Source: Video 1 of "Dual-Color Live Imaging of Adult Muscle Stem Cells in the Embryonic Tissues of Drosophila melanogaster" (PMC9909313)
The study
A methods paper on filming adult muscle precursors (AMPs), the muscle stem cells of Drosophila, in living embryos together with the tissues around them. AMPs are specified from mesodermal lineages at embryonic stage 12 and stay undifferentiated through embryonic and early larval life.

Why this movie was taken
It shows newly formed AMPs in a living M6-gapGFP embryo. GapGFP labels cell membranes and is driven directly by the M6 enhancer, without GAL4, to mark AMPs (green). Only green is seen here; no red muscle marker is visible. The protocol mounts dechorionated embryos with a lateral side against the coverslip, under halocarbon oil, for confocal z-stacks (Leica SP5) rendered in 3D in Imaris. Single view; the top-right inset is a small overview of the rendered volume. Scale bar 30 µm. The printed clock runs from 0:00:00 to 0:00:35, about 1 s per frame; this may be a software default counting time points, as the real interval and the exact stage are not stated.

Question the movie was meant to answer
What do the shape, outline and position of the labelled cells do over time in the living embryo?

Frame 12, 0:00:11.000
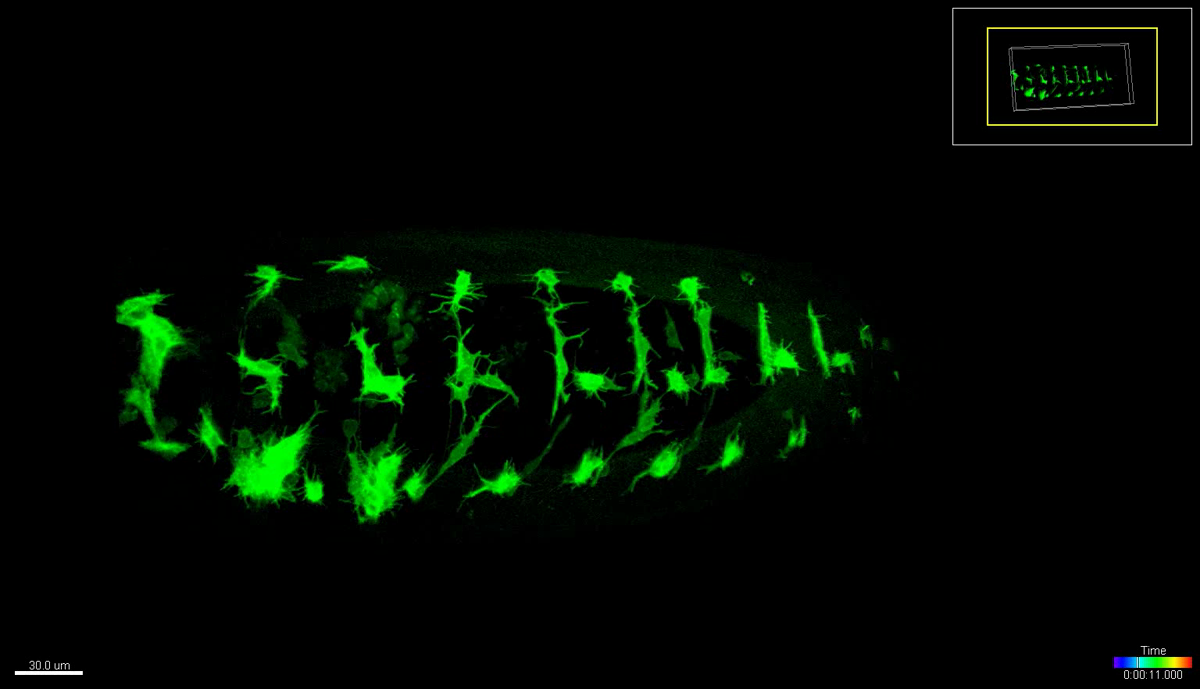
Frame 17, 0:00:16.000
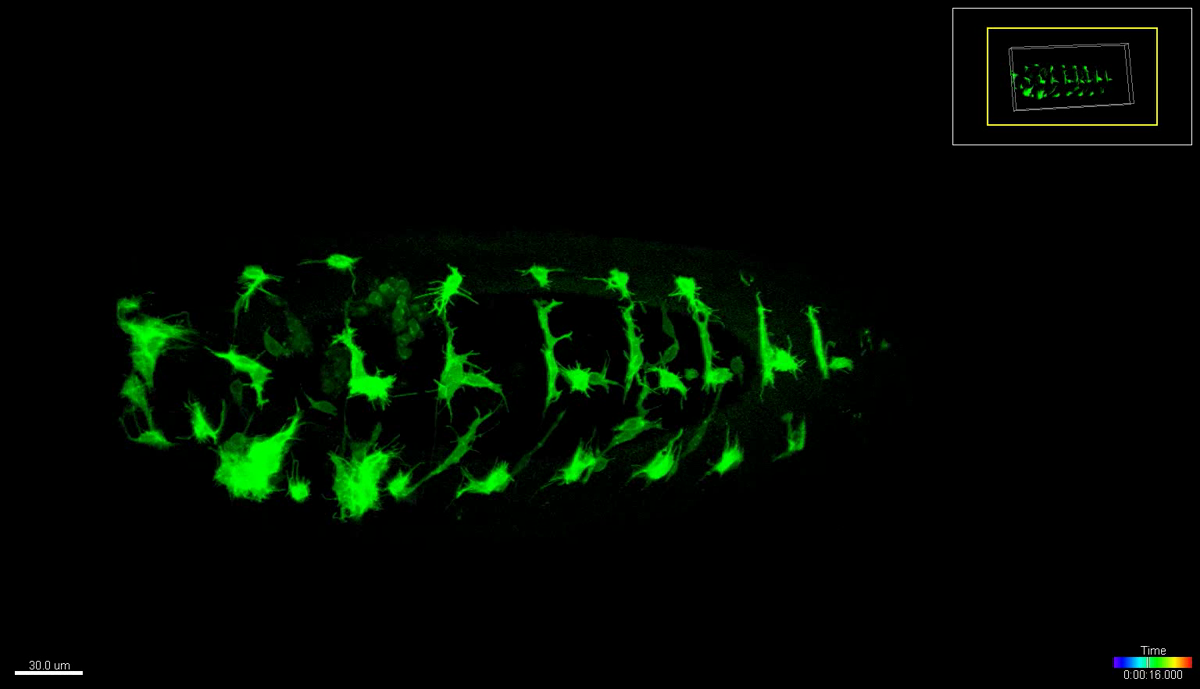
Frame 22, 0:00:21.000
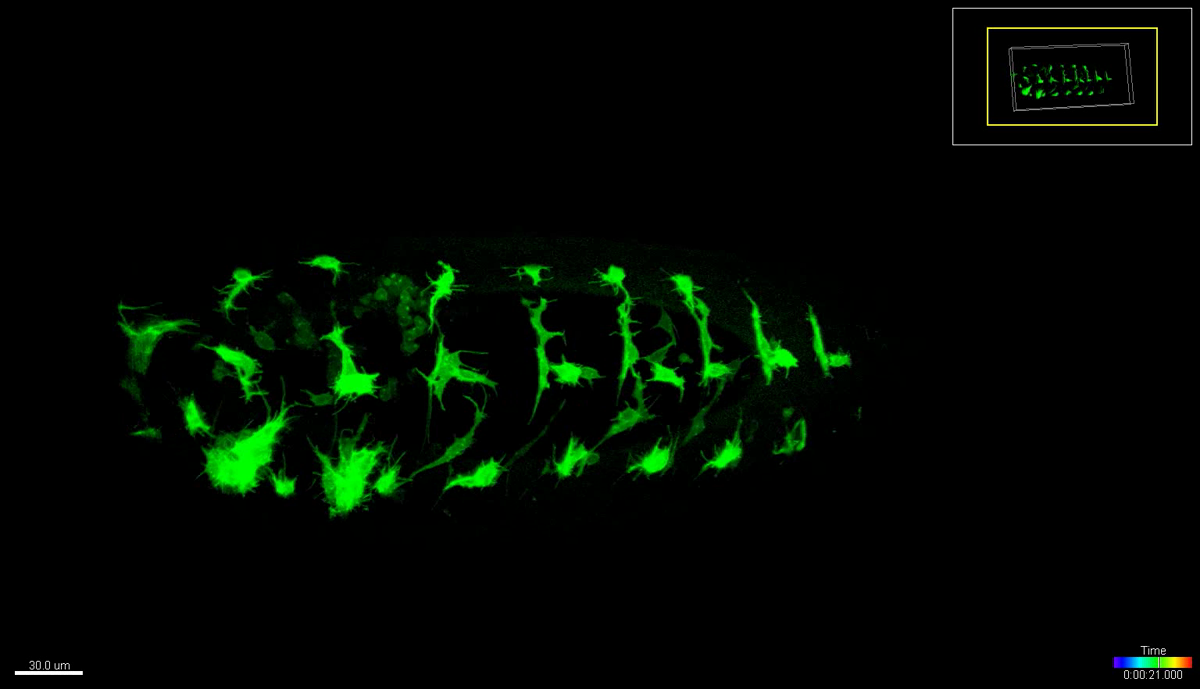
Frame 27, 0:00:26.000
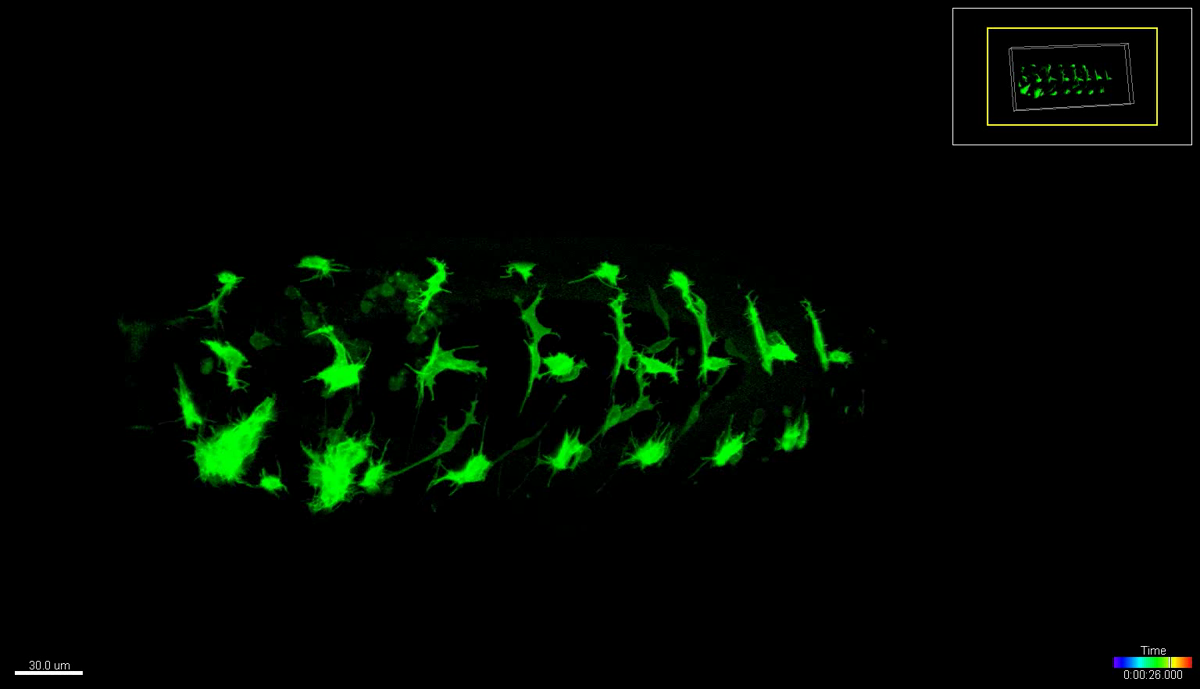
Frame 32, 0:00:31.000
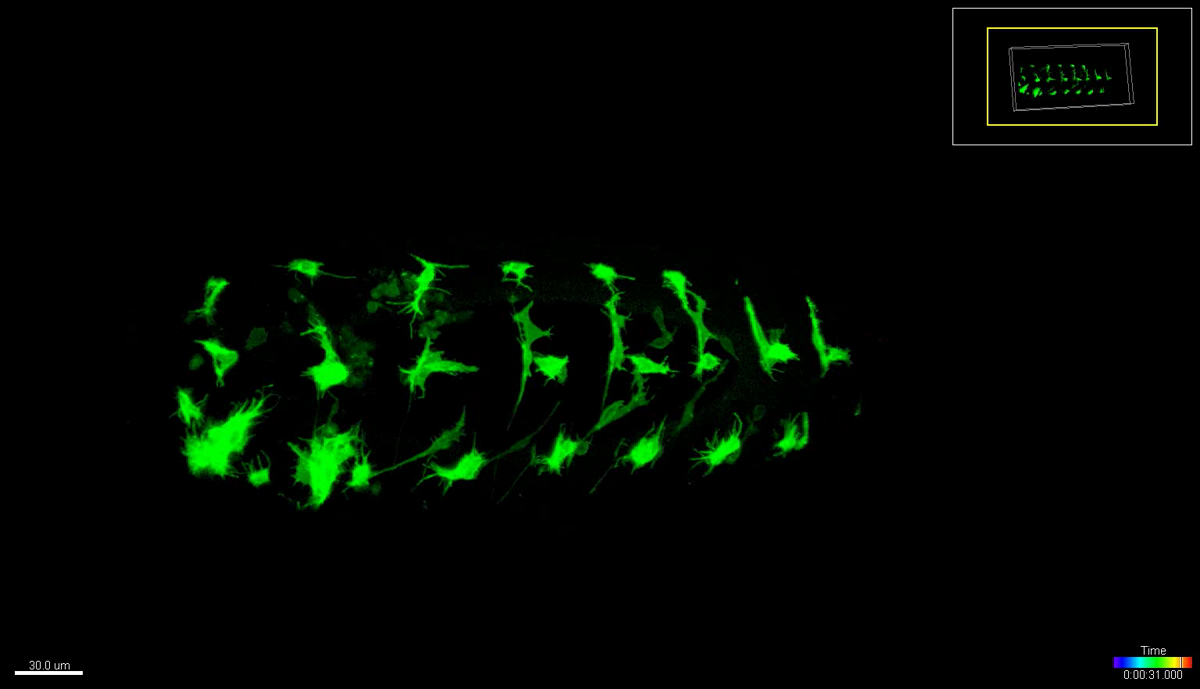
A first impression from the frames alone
A thoracic AMP appears to glide across a granular, weakly labelled structure that does not share its motion. Seen: a dim speckled patch lies in front of the posterior lateral thoracic AMP around frames 9-18. It becomes overlapped by that AMP around frames 19-26. A patch of similar size and texture then emerges on the tailward side in frames 27-36. The patch keeps nearly the same place, or drifts slightly tailward, while the AMP moves headward. The notes describe the rounded dorsal cells but not this patch or its crossing. Inference: the AMP-bearing mesoderm/body-wall layer slides over another tissue at a different depth, for example an internal organ, imaginal primordium or a blood-cell aggregate with weak M6 activity. If so, the neighbours an AMP can touch change with time, so partner turnover could partly reflect tissue sliding. It is uncertain that the early and late patches are the same object.

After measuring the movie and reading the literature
Muscle stem cells pass over a dim structure
In one filmed fly embryo, the muscle stem cells of the chest move headward with the body wall while a dim, speckled structure drifts slowly the other way, so two neighbouring stem cells in turn pass across it in the flattened image.

Limits first. This is one patch in one embryo in one movie; its depth, identity and the cause of the motion cannot be tested in a one-colour projection.

What the first reader saw is there, and starts earlier. A speckled patch about 15 µm wide comes out from behind the anterior lateral thoracic AMP (frames 2-9), stands free, is covered by the posterior thoracic AMP (frames 15-24) and comes out behind it (frames 25-36). Two of two lateral thoracic AMPs in view pass over it.

All 13 tracked AMP groups move headward. The first five frames include a shift shared by every group, so I count from frame 6: T2 and T3 move 72 px (about 32 µm), A2 46, A4 10 and A6 1 px. This graded field argues against one AMP crawling alone. The patch meanwhile drifts tailward at 1.1-1.4 px/frame when free. Relative to the patch, the posterior AMP shifts about 37-40 µm between frames 11 and 36.

A census of all trackable dim objects tempers the layer idea. Twelve of 20 follow the local body wall, so weak labelling does not itself make things stand still. Five of 20 go tailward and three lie between. In the thorax the split is 4 tailward, 2 intermediate, 4 with the wall, and one of the tailward ones had earlier moved headward, as a motile cell would. The dim objects are therefore not one coherent sheet.

Continuity of the patch is likely (about 80%) but not proven. The edge extrapolated across the crossing is met within about 1-3 µm in 11 of 11 frames, yet 10 of 11 fall short of it, and the late patch is brighter, coarser and hardly advances. The neighbouring strand is a separate object.

My best explanation (about 75%) is that the AMP-bearing body wall slides headward over deeper tissue. Headward advance of segments over other tissue is known for head involution (PMC5359570), which makes this an ordinary kind of movement seen with a new marker. A posteriorly migrating salivary gland (PMC3711039) could add the tailward part and is one candidate for the patch.

That sliding contributes to AMP partner turnover is untested; overlap in a projection is not contact. The source paper's text, both figures and the video still say nothing of the patch or the movement, and there are no supplements. The frame interval is unknown, so no speed per minute is given.

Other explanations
1) Two unrelated patches (20%). For: brighter, coarser and clustered late; 10 of 11 late edges lag the early line; late centroid flat. Against: lag only 1-3 µm on a 15 µm object; parts visible on one side or the other nearly throughout; strand separately resolved.
2) Patch actively migrates, e.g. salivary gland, which moves posteriorly at stages 13-14 (PMC3711039). Could explain the tailward third of the relative motion (35% that it contributes), not the AMP part.
3) Posterior AMP crawls by itself (5%). Against: 13 of 13 AMP groups move in one graded field.
4) Whole-embryo drift, roll or rendering change (5% as full cause). For: a shared headward shift in frames 1-5 (all 13 groups) and some shared upward drift. Against: after frame 6, T3 moves -72 px and A6 -1 px while the patch moves tailward. The upward-drift comparison is weak: T3 AMP -15 px by template but -6 px by centroid, patch -15 px.
5) Haze or autofluorescence (5%). Against: bounded granular outline, coherent track.

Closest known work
NEAREST, PMC5359570 (opened): live light-sheet imaging, stages 13-16; dorsal ridge and epidermal segments move anteriorly over the head and the eye-antenna primordium is pushed beneath by this relative motion. Same: superficial segments slide headward over other cells. Left as new: a measured AMP displacement gradient in one embryo, and one dim thoracic body crossed by 2 AMPs.
PMC4749548 (opened in passages): parent AMP study with m6-gapGFP; filopodia, muscle contact, muscle-layer depth, a 35-min time lapse at 1 min (Video 4, not viewable here). No sliding over internal tissue in the passages read; whether it shares data with this movie is untested.
PMC3711039 (opened): salivary gland migrates posteriorly, touching visceral mesoderm, somatic mesoderm and fat body. Same: an internal body moving tailward under somatic mesoderm; different: no AMPs.
PMC3174947 (opened): organ primordia migrate on visceral mesoderm; background.
PMC11698496 (opened): lymph gland migrates independently of dorsal closure; layers can be uncoupled.
PMC9553006 (opened): head involution and dorsal closure at stages 13-15.

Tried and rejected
Whole-movie displacements as the headline: replaced by frames 6-36 because frames 1-5 hold a shift shared by all AMPs. Hand-picked dim control (-2.76 px/frame): kept only as support, replaced by the 20-track census. Dim centroids in frames 4-10 and 19-23: merged with neighbours, not used. Left-edge fit beyond frame 22: contaminated. Claim that inner objects form one co-moving layer: dropped, since only 4 of 10 thoracic dim tracks go tailward. Upward drift as a control: weak, see rivals. Splices: none seen. Bleaching or general gain change: dorsal cluster stays at 61-73 while the patch brightens. Searches 17-19 and 24-29 returned no report of AMPs passing over an organ.

